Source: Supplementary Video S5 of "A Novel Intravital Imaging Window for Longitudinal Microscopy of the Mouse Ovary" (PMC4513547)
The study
The authors build a titanium window, stitched into the side of a mouse, that holds the ovary, oviduct and nearby fat pad under a coverslip. They use it to image ovarian structure, responses to hormones and transplanted human ovarian cancer cells in living, anaesthetised mice.

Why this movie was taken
The text cites it when discussing the oviduct and how tumour cells might travel in the reproductive tract. It appears to be a greyscale stereomicroscope recording of tissue in the window. No fluorescent marker is named; the look fits the paper's haemoglobin-contrast imaging, in which blood vessels appear dark, but this is not stated. A white rectangle outlines the upper right of the field; its meaning is not given, and the image seems to continue across its border at the same scale. Which structure is the oviduct is not labelled. Mouse strain, whether tumour cells are present, and frame interval are not given. No clock is printed. Scale bar 100 µm.

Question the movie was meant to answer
Does the tissue inside the outlined region move or change shape over time compared with the tissue around it, and if so, how?

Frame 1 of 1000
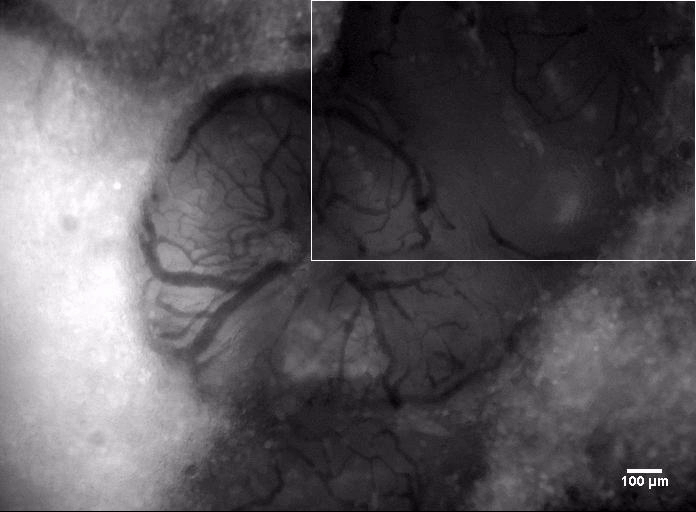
The living reproductive tract lies under the window with its blood supply apparently intact. Haemoglobin probably provides the contrast, so the dark branching lines are blood-filled vessels. A rounded lobe a little under 1 mm across carries a thick vessel curving around its margin, while finer branches spread over its surface and several trunks converge near its centre. That layout could be an ovarian structure, such as a large follicle or corpus luteum, or a coil of oviduct with its vascular mesentery; this frame cannot decide. The bright, grainy tissue on either side is probably fat pad.

The outlined region takes in part of this lobe and smoother, more sparsely vascularised tissue beside it, possibly an oviduct wall. In mammals, the oviduct moves eggs and embryos using beating cilia and rhythmic smooth-muscle contraction, which kinks and narrows the tube; the same transport could, in principle, carry shed tumour cells.

The recording tests whether this region moves on its own. Breathing and pulse should mostly shift neighbouring tissues together, whereas muscle contraction should deform one segment locally. The vessels serve as landmarks for telling these apart. For now the vessels are filled and sharply defined, but one frame shows neither blood flow nor contraction.

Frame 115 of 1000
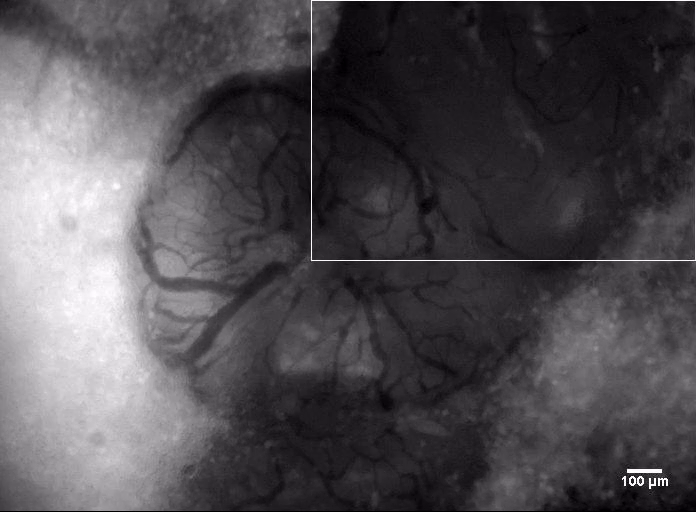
The oviduct moves its contents while its wall deforms around them. Inside the outlined part of the coil, pale bodies slide roughly 150 µm beneath surface vessels that hold their places, and by about frame 95 they gather against a curved vessel. Pale bodies in the left lobe slide the same way along the arch of the coil. In an outer loop of the outlined tissue, a longer pale body creeps about 150 µm toward the edge of the field. Objects passing under fixed vessels along a curved track are most simply luminal contents, perhaps mucus, shed cells or eggs in cumulus; the movie does not identify them.

The lower right wall unrolls by about frame 60, so its looped branches straighten into a fan and the rim vessel fades, while the flanking, probable fat hardly moves. Smooth-muscle contraction or relaxation would do this, though a local tilt remains possible. A lumen with moving contents makes an oviduct coil around its mesosalpinx much more likely than a follicle or corpus luteum. Whether muscle or cilia drive the bodies is not shown.

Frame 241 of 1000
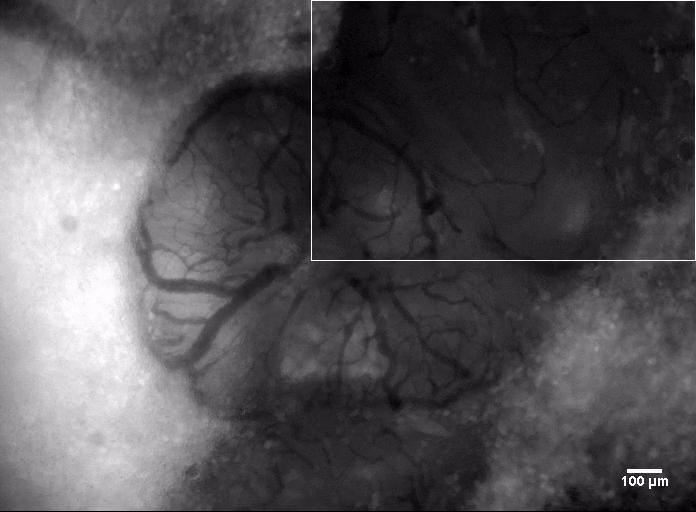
The outer loop of the outlined tissue carries its contents out of view. The long pale body passes the edge of the field by about frame 190, and smaller bodies then run the same way from the loop's far end beside the probable fat, covering about 400 µm in roughly 15 frames near frame 215. In the coil, the clump against the curved vessel stays parked, while bodies in the left lobe slide back about 100 µm, so the segments are not emptying together.

The coil wall partly reverses its earlier deformation, which fits smooth muscle cycling rather than one-way drift. In the lower right sector the straightened branches curl back into a loop and the rim vessel reappears, mostly after frame 200. Vessels in the tissue just beneath the coil blur, as if the wall has rolled over them or they have changed depth.

The thick trunks shift by only about 10 µm. In the outlined region a vessel linking to the short curved segment emerges, more likely by rising into focus than by refilling. Which phase is contraction remains unresolved.

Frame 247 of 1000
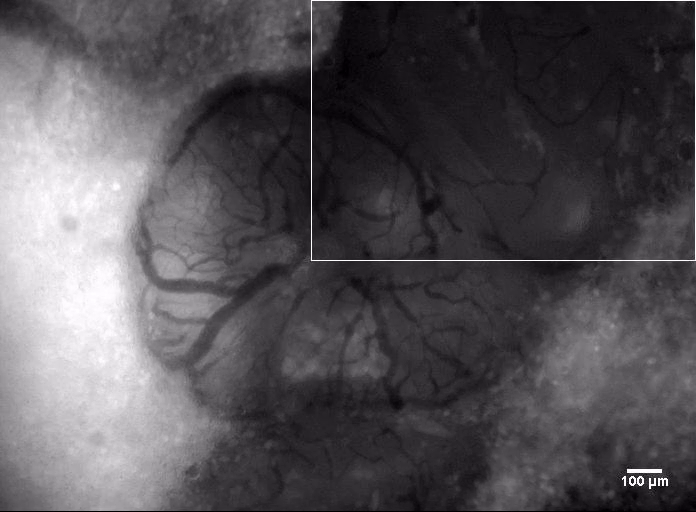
The oviduct is nearly still over these few frames. The coil's trunks, marginal vessel, inner junction and the pale swelling keep their positions to within about 3 µm, and fine detail neither sharpens nor blurs consistently in any part of the coil, so there is no sign of fresh muscle shortening or of the tissue rising through focus.

The luminal contents are almost parked too. A pale body in the outer loop keeps its place, and a larger clump nearer the loop's far end creeps only slightly toward it. The coil's clump stays against the curved vessel. Contents that ran quickly along this loop shortly before can therefore come to rest in the same segment, as they would if a push from a neighbouring segment ended or the lumen ahead narrowed. The movie does not tell these apart. Blood-filled vessels stay similar in width, so there is no sign of constriction.

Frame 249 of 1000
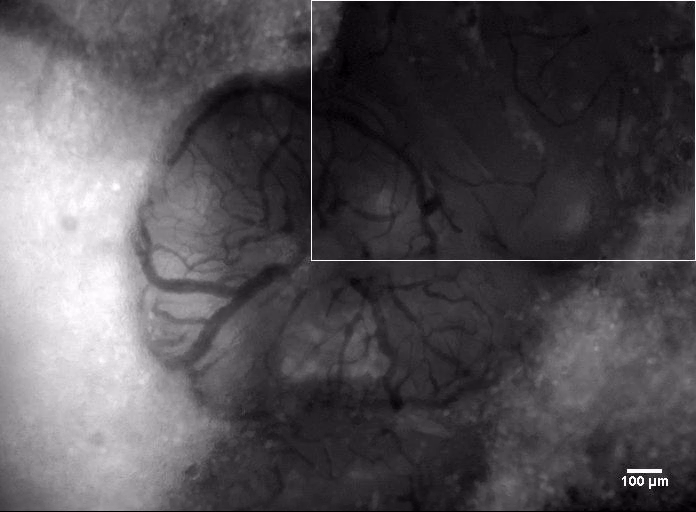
The oviduct holds still over these two frames. The coil's thick trunks, marginal vessel, branch points and the pale swelling keep their positions, and the luminal bodies in the coil and outer loop stay parked, so neither contraction nor transport is visible.

Most of the tissue dims by about 2-6% in a single step while its fine detail becomes very slightly crisper, and only the fat above the coil brightens. A change this broad without sideways movement says more about lighting, haze or a very small shift in the height of the whole tissue than about any one segment. It does not look like one set of vessels rising while another sinks. The trunks keep their width, so the dimming gives no hint of more blood in dilated vessels or of vasoconstriction.

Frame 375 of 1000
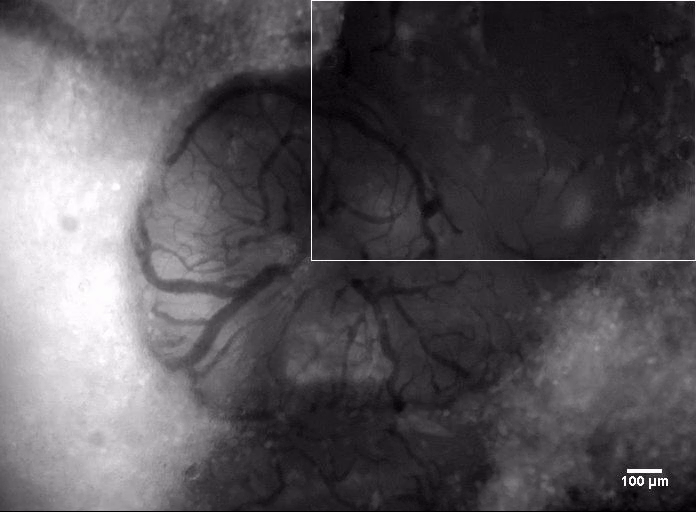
Luminal contents surge through the outlined tissue and then turn back, as peristaltic contraction would drive them. The outer loop is swept clear between about frames 253 and 267. From about frame 283 a train of pale bodies enters a middle tube, between the outer loop and the coil, and streams some 700 µm toward the swelling at roughly 15 µm per frame. Near frame 363 the train stops, and by the end it runs back toward the edge of the field. In the coil, the parked clump breaks up from about frame 315 and bodies travel over the arch toward the left lobe. In mouse oviducts, cumulus-egg masses swing back and forth with each contraction [PMC13128679]; what these bodies are is unknown.

The swelling shifts outward by about 15 µm as the middle tube fills and begins to retreat as the flow reverses, so its wall may be squeezing the contents back. The lower right branches open again, less fully than before. The V-shaped vessel of the outer loop fades by about two-thirds of the way through. The left trunks stay nearly fixed, so bulk motion cannot explain the transport.

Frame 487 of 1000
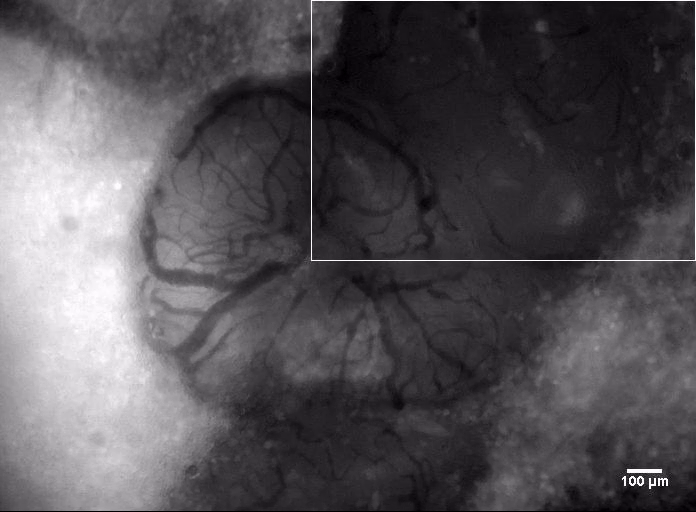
A wave of wall movement seems to pass around the coil as the outlined tubes empty. The pale swelling pulls back first, until about frame 395. The inner marginal junction follows and then the left wall, which slides about 30 µm along its own margin, mostly from frame 430 to 490. The flanking probable fat moves much less, which argues against bulk motion. Muscle contracting in turn along the tube would produce this order, although one moving segment dragging the next could too.

The middle tube returns its train of pale bodies past the edge of the field by about frame 400, leaving one patch parked near the swelling. In the coil, bodies run over the arch toward the left lobe until about frame 450, and a diagonal streak remains. A new body then enters the outer loop from the edge of the field. Fluid and solids are thus being shifted between segments, not in one steady direction.

The outer loop's V-shaped vessel returns, the vessel beside the swelling reappears in a different course, and the lower right branches re-form a loop as their rim vessel reappears.

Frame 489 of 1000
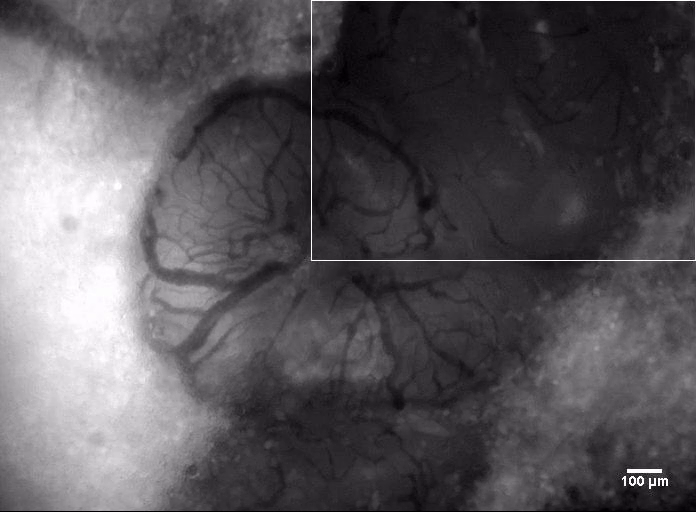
The coil holds the position reached late in the last interval, with no visible relaxation or further shortening over these two frames. Its left marginal vessel, thick trunks and branch points stay in place, so that wall movement was not a momentary twitch. The luminal contents are parked as well: the diagonal streak in the coil, the patch near the swelling and the body entering the outer loop all keep their places.

The whole field brightens by about 3-7% in one step, the fat included, and fine detail in the outlined tissue and lower right wall loses contrast by a few percent. Because everything brightens together without moving, this looks like stray light, haze or a slight change in the height of the whole tissue, not muscle activity in one segment. The softer look of the V-shaped vessel should not be counted as movement. Vessel widths look unchanged, giving no hint of vasoconstriction.

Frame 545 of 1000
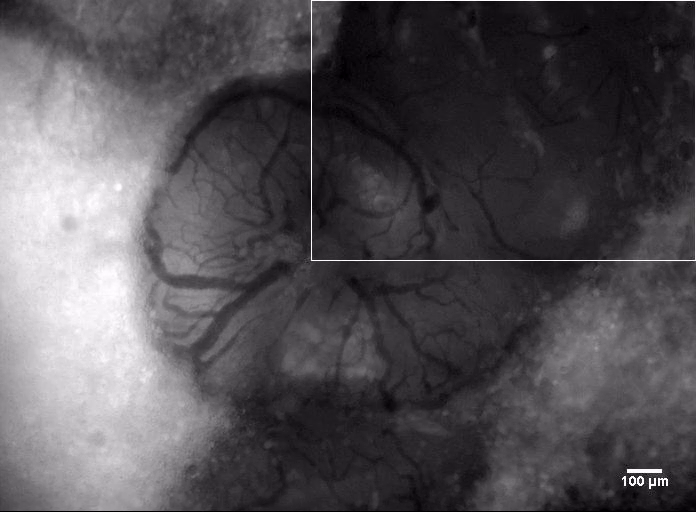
The coil drives its contents back and then rapidly to and fro as its left wall presses inward. From about frame 500 to 513 the pale streak slides some 170 µm back along the arch toward the curved vessel. From about frame 519 bodies run several hundred micrometres in both directions, reversing every few frames. Meanwhile the lower left wall moves about 20-25 µm toward the coil's centre while the flanking probable fat stays put. Muscle shortening there would help squeeze the lumen, but the movie does not show which wall closes it.

The lower right wall follows: its loop opens, and the root of its branches shifts about 20 µm, mostly near frame 525. The order swelling, left wall, lower right suggests activity passing around the coil, though pulling between segments could contribute.

The patch parked near the swelling since about frame 395 suddenly leaves, covering about 500 µm of the middle tube toward the edge of the field after frame 530. In the outer loop, the pale body advances from that edge. Beside the swelling a branched vessel comes into view, probably by changing depth.

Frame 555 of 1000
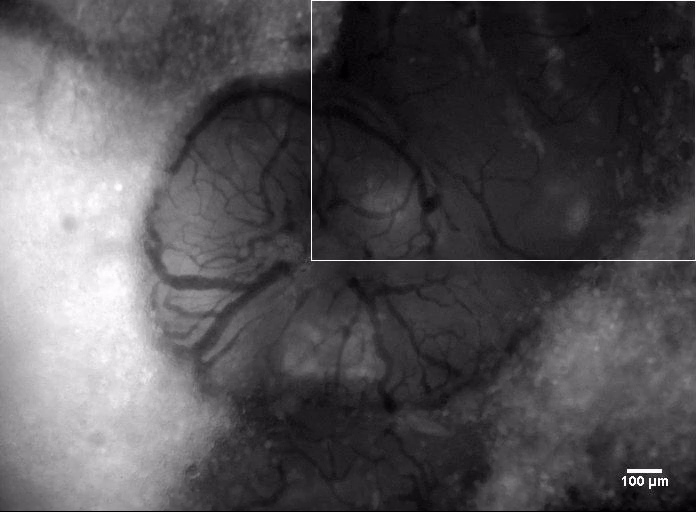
The coil's contents settle after their rapid back-and-forth. The grainy pale material slides along the arch and packs against the curved vessel in the outlined region, so its inner part clears and a smaller, smoother glow remains. Single bodies behind it are still arriving from the left lobe, moving beneath surface vessels that do not shift. This is transport over a short distance toward the curved vessel, not a change in depth alone.

The patch that was crossing the middle tube reaches the edge of the field and goes out of view, leaving that tube almost clear. The outer loop keeps its pale bodies.

The left trunks move inward by at most another 5 µm, so the earlier roll has not relaxed, and the lower right wall stays open. A lumen squeezed from one side and pushing its contents to the other would fit both observations, although cilia could also help move them. Vessel widths give no sign of constriction.

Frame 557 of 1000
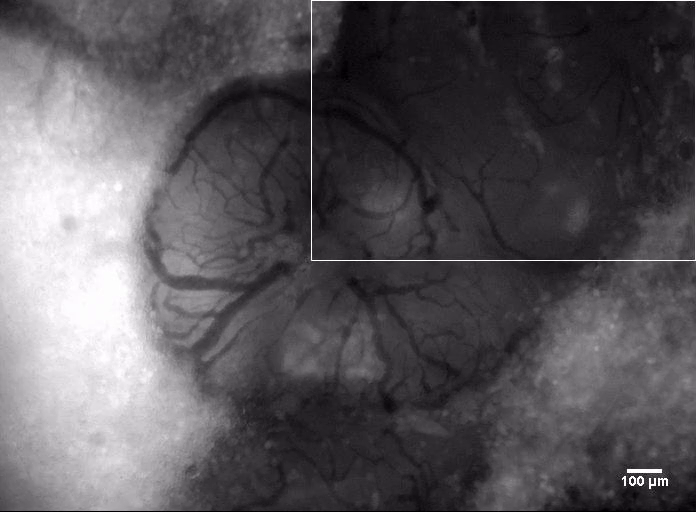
The coil holds its inward-rolled shape over these two frames. The left trunks, their crowded side branches and the marginal vessel keep their positions and widths, so this wall shows neither relaxation nor further shortening. The main clump of luminal material stays packed against the curved vessel.

The whole field brightens by about 3-12% in a single step, and fine detail in the outlined tissue and lower right wall loses up to a tenth of its contrast. The flanking probable fat brightens with everything else. Nothing moves sideways, so stray light, haze or a slight change in the height of the whole tissue explains this better than muscle activity or a change in blood supply. The curved vessel and the swelling's edge look softer for the same reason, as does the V-shaped vessel, and this does not weaken the earlier evidence that the pale material moved along the coil.

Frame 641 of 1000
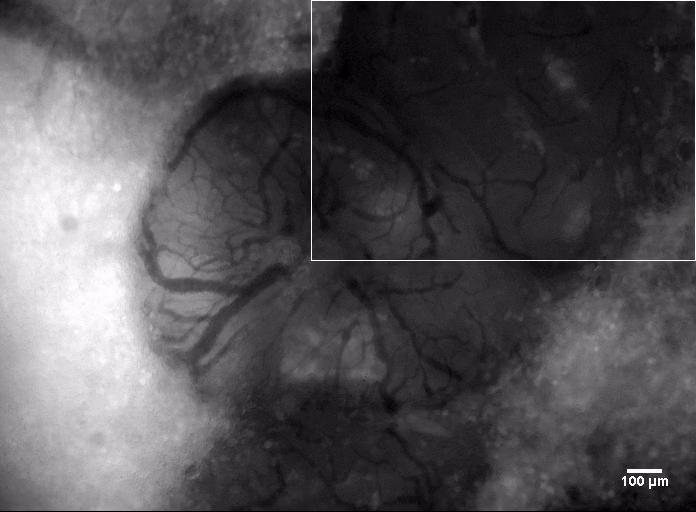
The coil's contents swing one way and then back, while its left wall relaxes. Separate pale bodies in the outlined part slide about 130 µm toward the curved vessel, pause near frames 590-610, and return almost the same distance by the end; the main clump joins the return from about frame 625. This smooth reversal beneath fixed vessels is luminal movement, and it explains why the single glow gives way to grainy spots. Muscle acting on fluid from either end of the segment could drive it, but cilia alone, which in other work carry material steadily one way, would not readily reverse it [PMC13128679].

The left wall eases gradually outward by about 15 µm while the flanking probable fat stays put, so its inward roll is at least partly reversible. The lower right wall stays open.

In the middle tube a few small bodies leave toward the edge of the field before about frame 600. In the outer loop, the large pale body advances about 75 µm and then parks. The branched vessel beside the swelling becomes clearer, probably by rising into focus.

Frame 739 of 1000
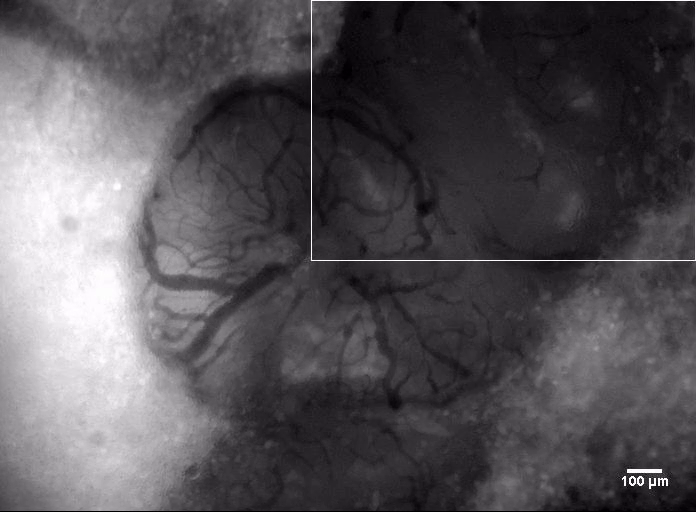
A second round of wall movement begins in the outlined tissue. The pale swelling pulls back about 30 µm toward the coil, mostly between frames 700 and 715, and the inner marginal junction shifts nearly 20 µm soon after. As in the earlier round, movement of the swelling comes before movement of the coil's margin, which supports activity passing in sequence, though tissue traction is not excluded.

The contents move at about the same time. Small bodies run roughly 700 µm along the middle tube, from the swelling to the edge of the field, near frames 695-722. In the coil, bodies travel over the arch toward the left lobe in two bouts, until about frame 695 and again around 700-720, leaving a diagonal streak. The large body in the outer loop stays parked, then advances about 50 µm. The retreating swelling may be emptying the lumen beside it.

The left wall eases slightly outward. From about frame 720 the lower right wall curls back into a loop and its rim vessel returns. The branched vessel beside the swelling shrinks to a short hook, probably by tilting out of focus.

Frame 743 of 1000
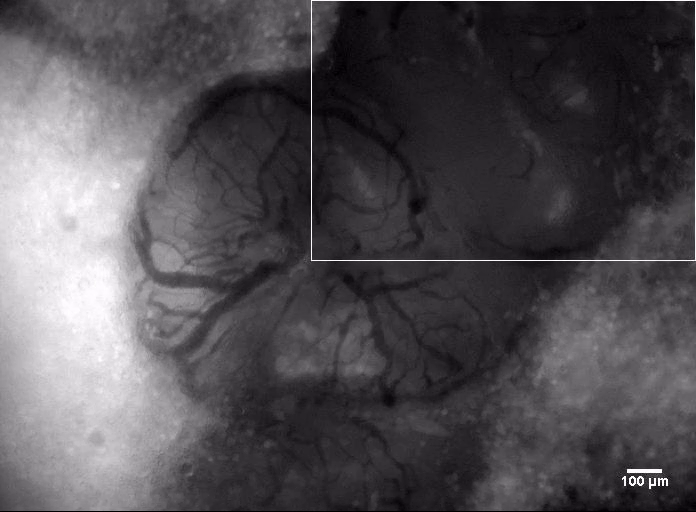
The whole coil is carried sideways by roughly 15-30 µm within four frames, and the tissue around it moves too, so a bulk jolt explains this better than a fresh contraction. The left trunks, inner marginal junction, pale lobules and lower rim junction all shift the same way, the swelling moves most, and the flanking probable fat moves by about 10 µm. The branching pattern is largely preserved. No other displacement shared by all these tissues has been nearly as large, so regular breathing is an unlikely cause; a gasp, a body movement or a tug from nearby gut are guesses that would fit.

Some local deformation rides on top, since parts of the coil move by different amounts. In the outlined region the swelling shifts toward the coil and the short branched vessel beside it becomes a simple hook, probably because that surface tilts. Vessels beneath the coil also sharpen. The pale bodies in the coil and outer loop are carried along with the tissue, with no clear extra transport. Vessel widths look unchanged.

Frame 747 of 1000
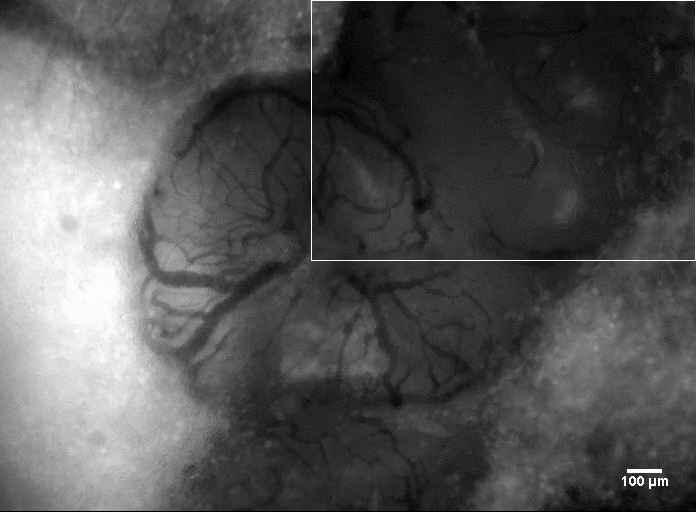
The coil swings back the opposite way, so the sideways jolt in the last note was temporary. The left trunks, marginal vessel, lower rim junction and outlined swelling all move together by roughly 10-25 µm, most of the way to their earlier places, and the branching pattern is largely preserved. This single out-and-back movement stands alone, whereas regular breathing should recur at similar size, so a gasp or brief body movement remains the better guess.

The tissue does not move as a perfectly rigid sheet: the swelling returns farther than the coil. In the outlined region the hooked vessel straightens, a dark vessel appears on the coil side of the swelling, and the swelling's edge and the coil's pale streak look sharper. These changes probably reflect a small tilt or depth change as the tissue settles. The luminal bodies return with their tubes, so they are not yet being transported independently.

This swing is as large as some wall movements attributed to muscle, but it lasts only a few frames, whereas those movements build over tens of frames and differ between segments. Vessel widths look unchanged.

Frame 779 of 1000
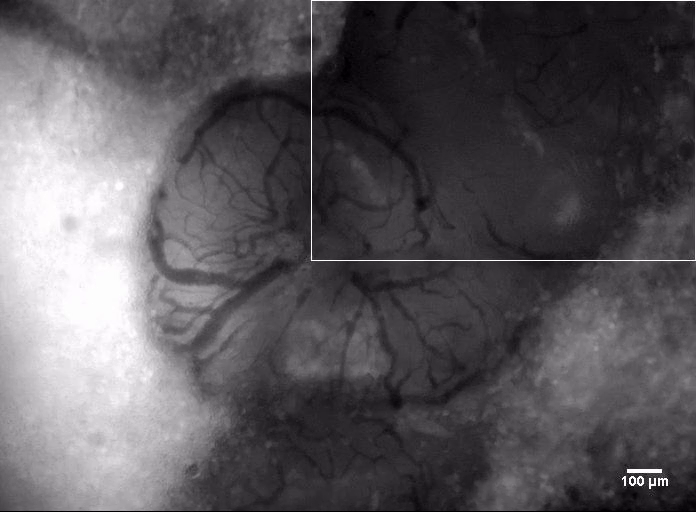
The outer loop expels its large pale body as the coil's left wall rolls inward again. The body, long parked or creeping, speeds up along the loop away from the edge of the field, passes about 140 µm by frame 775 and is then swept out of view toward the far end beside the probable fat within a few frames. Smaller bodies follow it. A contraction behind the material, or an opening ahead of it, would release it like this; the movie does not distinguish them. The streak in the coil stays nearly in place.

The left wall's trunk and rim move roughly 20-25 µm toward the hub, gradually rather than in one swing, and the side branches outside the lower trunk crowd together. The inner marginal and lower rim junctions barely shift and the flanking fat moves less than 10 µm, so this is local deformation. It repeats the earlier roll, and again comes after the swelling has pulled back.

The lower right branches finish curling into a loop. The hooked vessel beside the swelling fades by about mid-interval, probably by tilting out of focus.

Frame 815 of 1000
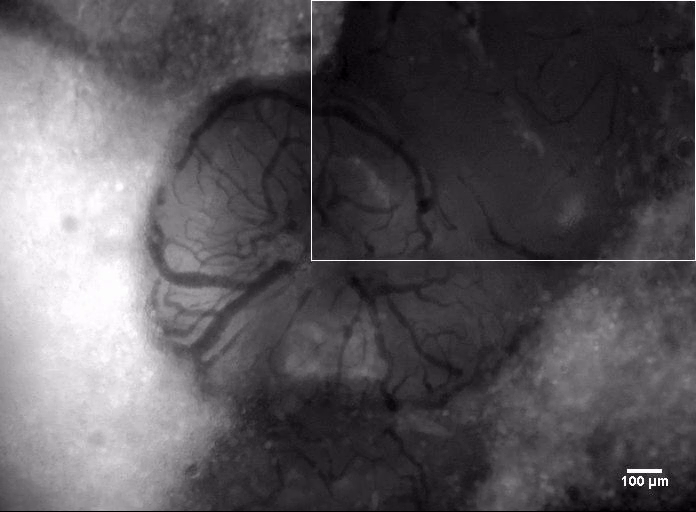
The coil's lower right wall unrolls again while the left wall holds its inward roll. In the lower right, the looped branches open into straighter ones and the rim vessel fades, mainly near frames 785-810. In the earlier round this sector also opened after the left wall had moved, so the two look like successive stages of one movement around the coil more than independent segments, although mechanical pulling could give the same order. The left trunks move little, which argues against a whole-coil swing.

The last bodies run through the outer loop by about frame 800 and leave it clear. The fine mesh there then gives way to a sharper V-shaped vessel, perhaps because pale contents and the distended wall no longer obscure it. In the coil, the pale streak slides nearly 100 µm back toward the curved vessel after about frame 790, the same direction as in the earlier round.

The vessel on the coil side of the swelling lengthens toward the coil, probably by changing depth, while the swelling's position changes little.

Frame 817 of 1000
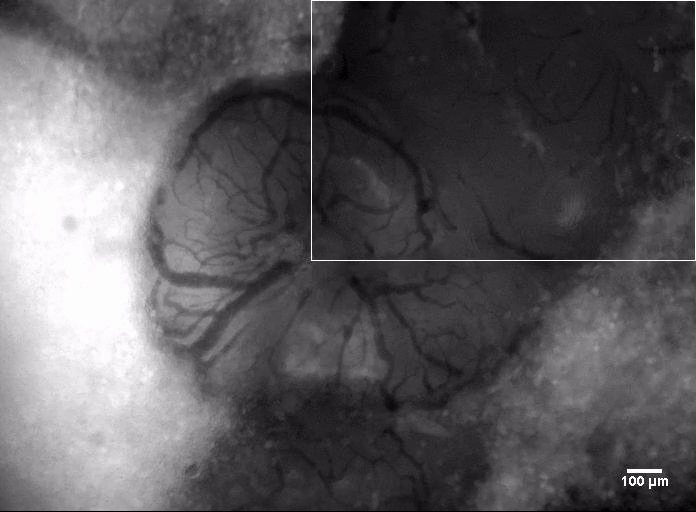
The coil holds its shape over these two frames, with the left wall still rolled inward and the lower right wall still partly open, so neither segment visibly shortens or eases. The left trunks, their crowded side branches and the marginal and lower rim junctions keep their positions and widths, giving no sign of constriction. The coil's pale streak also stays essentially where it was.

The whole field brightens by about 4-10% in one step, the probable fat included, and fine detail softens over most of the coil and outlined tissue. Similar steps occurred by frames 489 and 557, each without movement. They share no obvious link with wall or luminal motion, so stray light, haze or a slight change in height of the whole tissue is the likely cause, and they are too irregular to be read as breathing. The V-shaped vessel and the pale swelling look softer for this reason, which does not undo the vessel's earlier appearance.

